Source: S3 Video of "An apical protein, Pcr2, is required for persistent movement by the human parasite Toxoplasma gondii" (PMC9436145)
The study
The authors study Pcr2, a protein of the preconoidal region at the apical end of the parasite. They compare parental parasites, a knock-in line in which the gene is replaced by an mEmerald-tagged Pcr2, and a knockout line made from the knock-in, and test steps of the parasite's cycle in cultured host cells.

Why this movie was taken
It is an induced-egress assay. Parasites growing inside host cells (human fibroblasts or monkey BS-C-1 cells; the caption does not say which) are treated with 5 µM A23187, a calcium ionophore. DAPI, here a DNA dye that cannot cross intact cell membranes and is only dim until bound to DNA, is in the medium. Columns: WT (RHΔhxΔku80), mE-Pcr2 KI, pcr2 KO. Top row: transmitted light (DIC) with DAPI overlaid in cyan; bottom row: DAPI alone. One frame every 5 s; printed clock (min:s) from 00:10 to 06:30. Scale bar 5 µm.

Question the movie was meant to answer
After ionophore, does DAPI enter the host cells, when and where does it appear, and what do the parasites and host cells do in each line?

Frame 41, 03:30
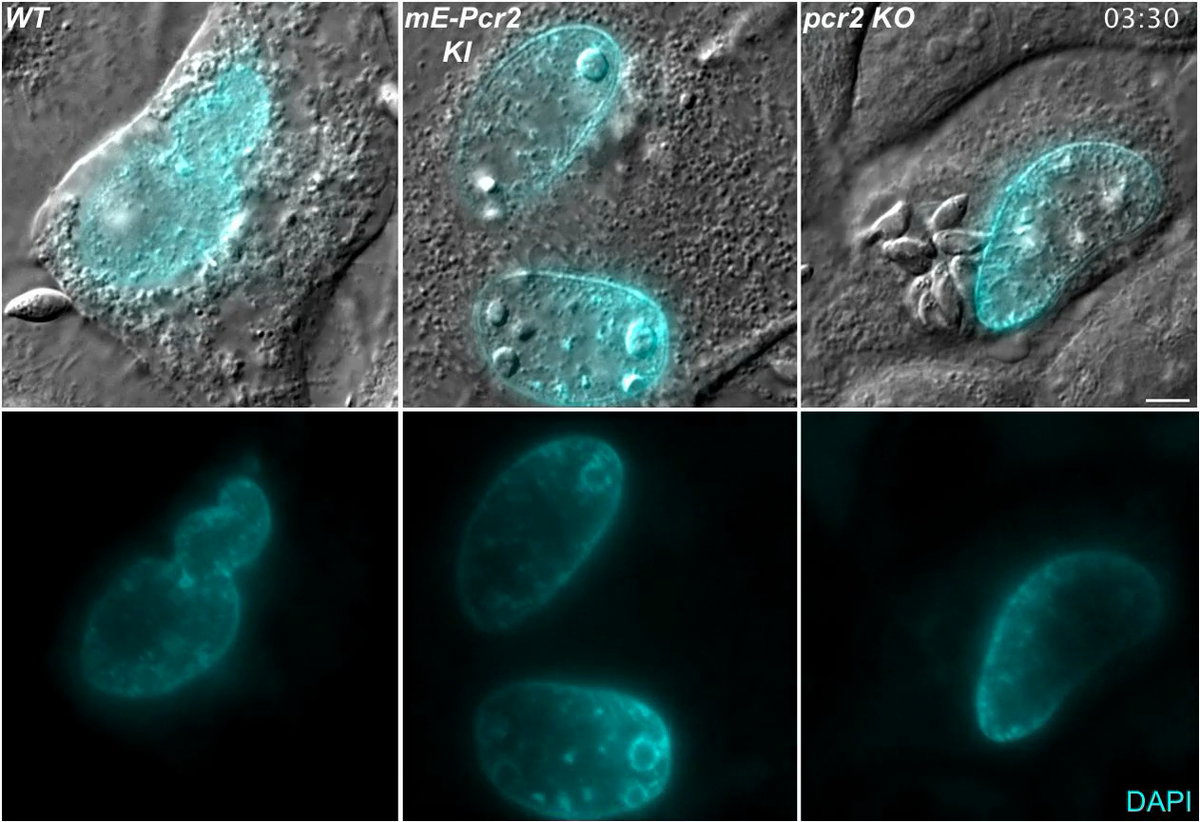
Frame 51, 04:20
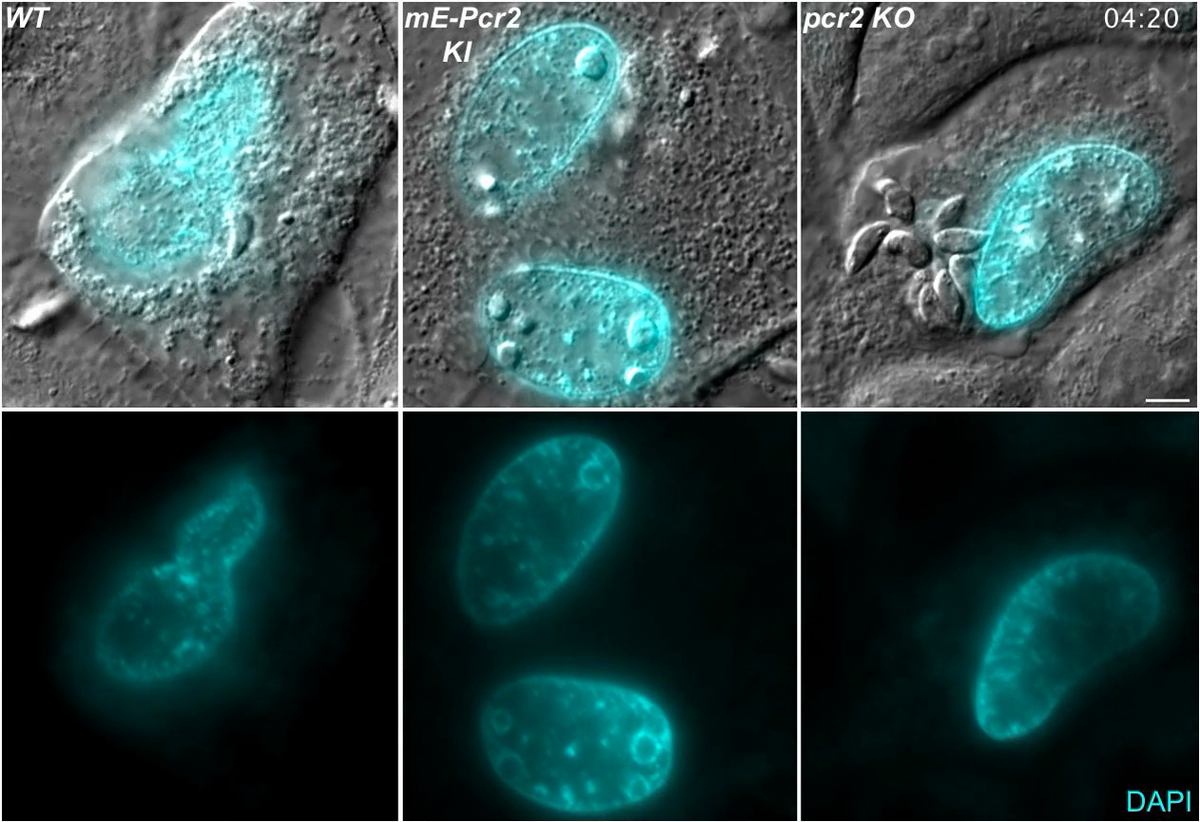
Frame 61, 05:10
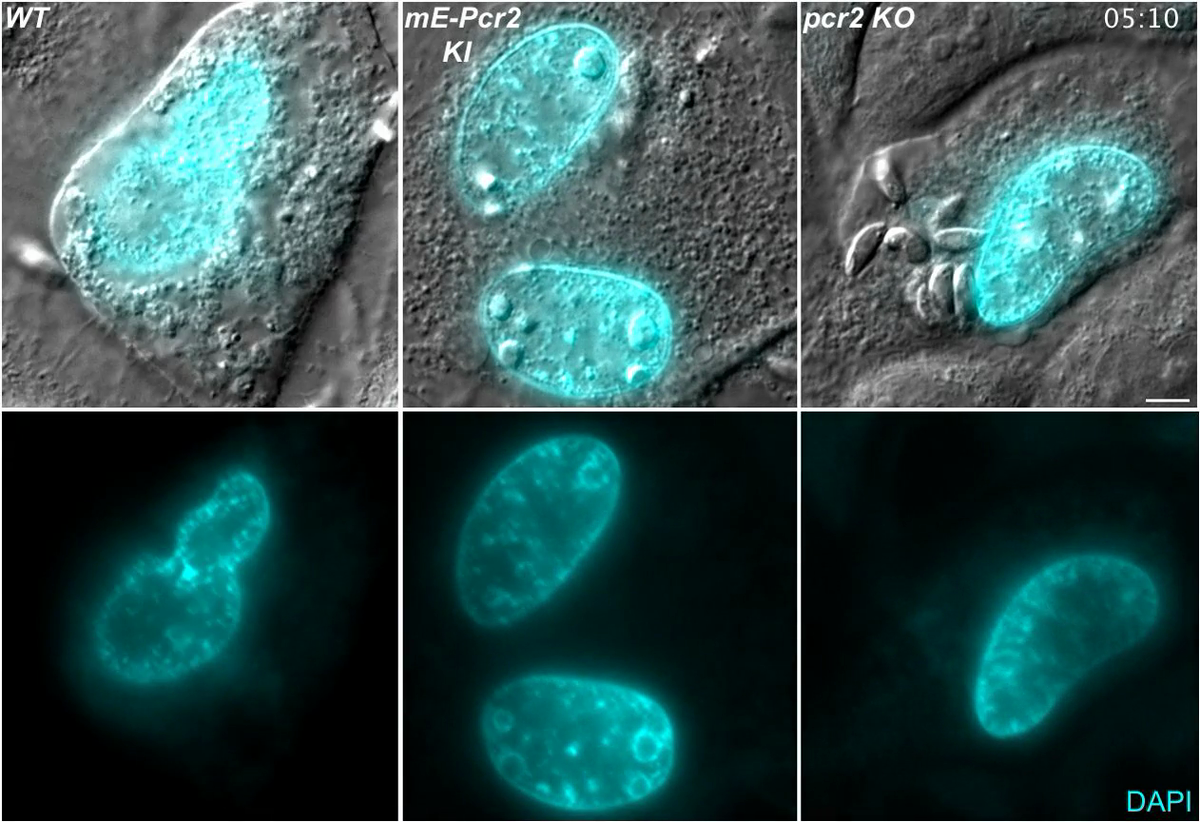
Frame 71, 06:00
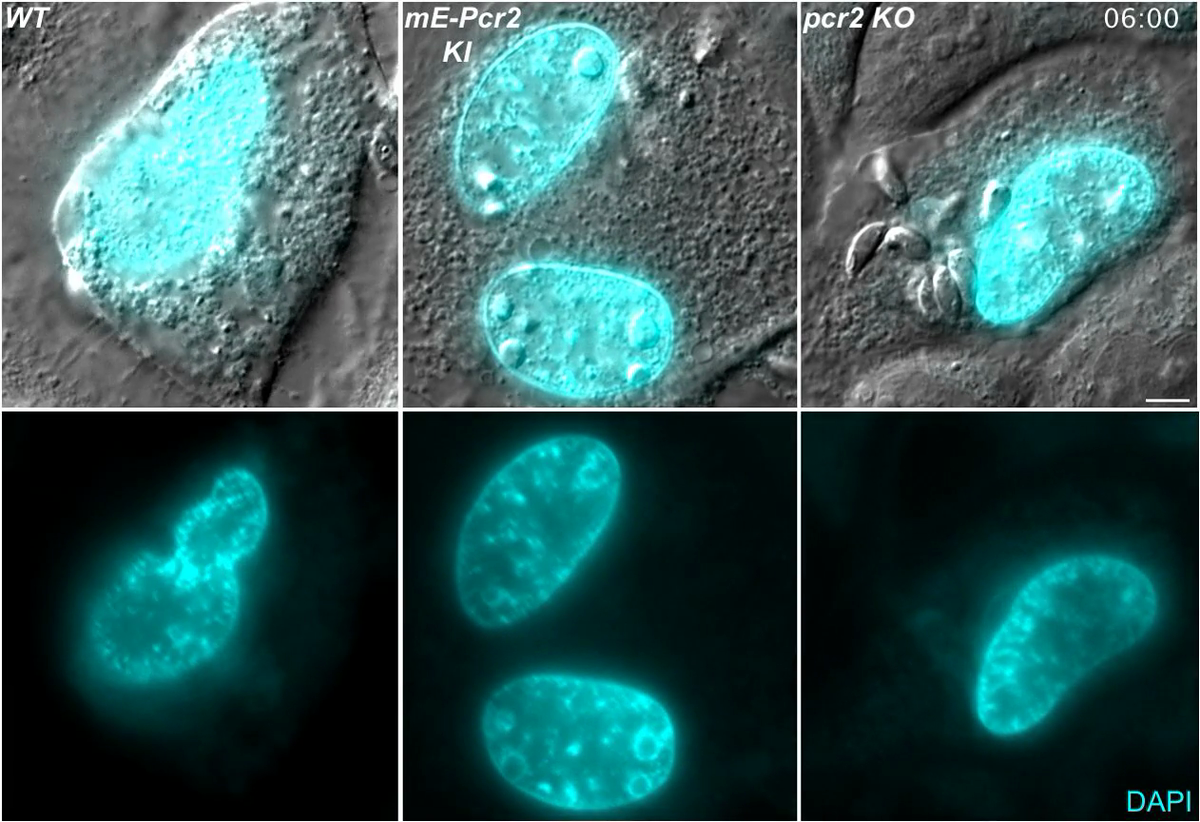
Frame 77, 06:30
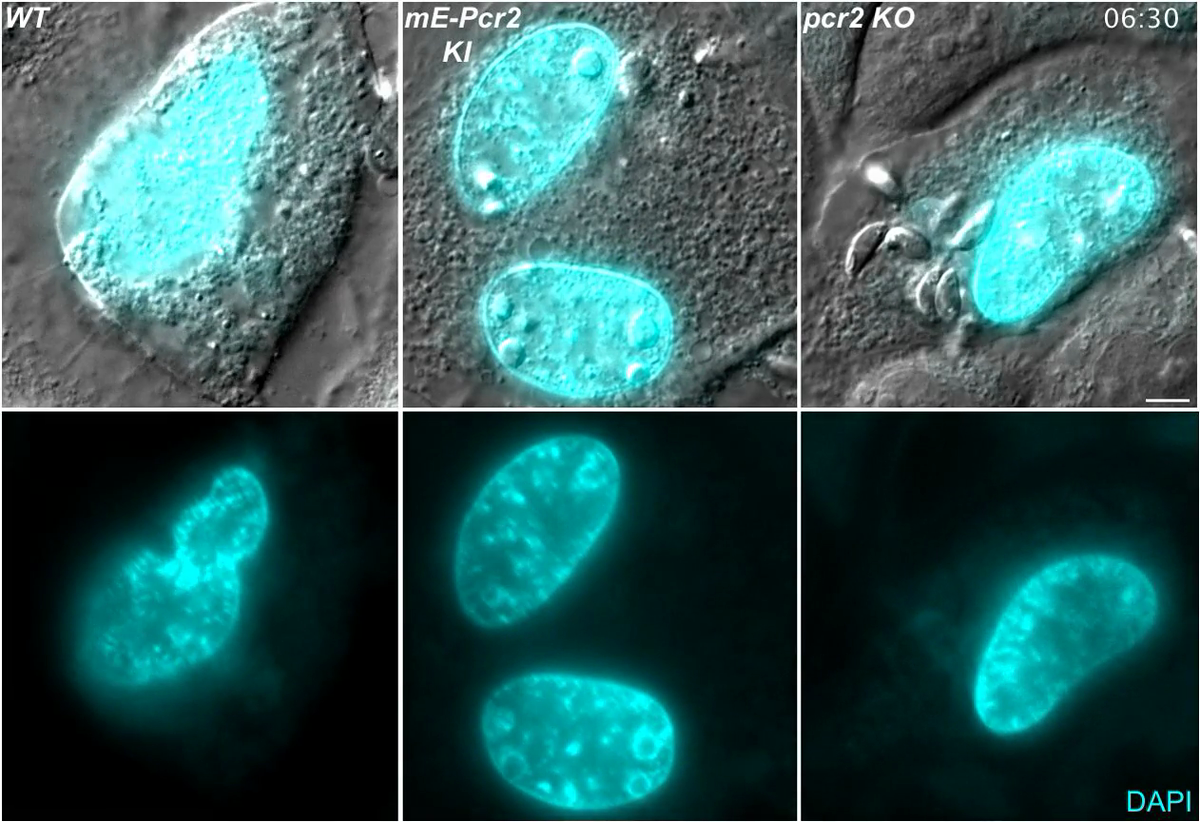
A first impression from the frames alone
A knockout parasite slides out and swings back repeatedly, as if on an elastic tether. The same parasite slides along the nuclear edge by 05:30, returns toward its siblings at 05:40-05:50, goes out again by 05:55 and is back by 06:30. Stalled motility predicts stopping; return toward the start suggests either recoil from a basal residual-body connection or real reversal of gliding direction. These are different defects: failure to sever siblings or failure to sustain polarity and force. In other work wild-type parasites leave the residual body at egress.

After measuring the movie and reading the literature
Mutant parasite slides out, then back, twice
In one recording, one Toxoplasma parasite lacking Pcr2 twice shot about 3-4.5 micrometres out of its broken vacuole and slid back; the paper already describes such 'backward sliding', and what pulls the parasite back is untested.

No test that would decide the cause could be run: there is no basal label, no volume imaging, no cutting, and only one frame per 5 s. What follows concerns one parasite in one vacuole.

The motion is real. In the cyan-free channel the parasite's midpoint moves 3.1 µm in 5 s, holds, and returns to within 0.3 µm of its frame-64 place by 05:50. It jumps 4.3 µm by 05:55 and is within 1 µm again at 06:30, the last frame. It had already moved 1.1 µm from f63 to f64. Nucleus and upper background hardly move. The body does not flip between frames: the nucleus-side end, taken as apical from rosette geometry, leads out and the other leads back.

What brings it back is not shown. One return slows, as recoil would; the other creeps and then speeds up, just after a sibling leaves the space below. No thread is resolved behind it, although another parasite in the panel halts with a dark spot at its basal tip and a faint streak toward the vacuole.

The exact pattern was not found again in 3 other knockout egress panels, one of them only coarsely sampled. In S2 a parasite returns to its cluster by what looks like a forward loop; in S4 one halts and one pivots. I noticed no return in dense wild-type frames from S2 and S3. In Matrigel, 0 of 10 moving knockout tracks went out and back, but the cut-off was close to the size of this event. Sharply reversed step pairs were, if anything, commoner in knockouts (about 2 of 29, against 1 of 101 wild-type). That is too few to conclude and runs against my preferred reading, unsustained thrust with passive return under local load, which I now hold at about 50%. A tether as main cause is about 20%, intrinsic loss of direction about 20%, and pushing about 10%.

The source paper already reports the behaviour: 'vacillating multiple times', and 'sudden forward movement followed by long pauses or backward sliding', with lost direction or host resistance as possible causes. Figs 5-8 plot or show dispersal, DAPI entry, pauses and parasite positions, not backward distance. No passage on a residual-body tether was found. Elsewhere, siblings are joined through the residual body until egress and leave it behind, and sporozoites lacking TRAP-family adhesins glide back and forth.

So the observation is confirmed but not new. What remains is two measured excursions of one parasite and an untested tether idea.

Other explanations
(1) Elastic basal/residual-body tether as main cause, about 20%. For: basal end leads back near the same place twice; another S3 knockout parasite (f56-77) halts with a dark spot at its basal tip and a faint streak toward the vacuole; one S4 parasite stops with its basal tip at the vacuole from f168. Against: no thread resolved; second return accelerates; the S2 looping parasite re-enters from another side; residual body is left behind after ionophore in a reporter line with normal egress. Needed test, not possible here: labelled basal complex, volume imaging, cutting. (2) Intrinsic loss of direction or motor reversal, about 20%: the paper's other proposal; the Matrigel step pairs lean this way on about 2 events. (3) Push by siblings or host contraction, about 10%: the fast step f76-77 follows a sibling leaving the space below (f74-76); does not explain f66-69, when the nucleus did not move. (4) Drift, focus or identity swap: rejected.

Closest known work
PMC9436145 (opened, source): same behaviour, same movie, stated in words. Left as new: distances and timing for 2 excursions of 1 parasite, and an untested tether idea. PMC5375643 (opened at passages): siblings connected through the residual body until egress; after A23187 the F-actin network collapses and the residual body is left behind; not a Pcr2 knockout, no recoil in the passages read. PMC8557484 (opened at passages): Plasmodium sporozoites lacking TRAP-family adhesins still show back-and-forth 'patch gliding' over one adhesion point; another organism, extracellular, other genes. PMC3406075 and PMC6785269: abstracts only, not opened.

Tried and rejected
Drift or focus (rejected). Threshold dependence (3 of 4 agree). Visible tether by contrast enhancement (none here; suggestive streak on another parasite). Simple decaying recoil (matches the shape of 1 of 2 returns). Automated Matrigel reversals: out-and-back 0/21 WT, 0/10 KO, 0/15 complemented; step-pair reversals slightly higher in KO on about 2 events; injected tracks were easier than the real event. Frame-difference traces in S2/S4 mixed with host motion, so events could not be counted. KI crop in a check missed the vacuole, so it gives no control. Searches found no paper on tethered recoil at egress among the results shown. My first draft counted 2 of 3 knockout panels as repeats; that was too generous and is withdrawn.

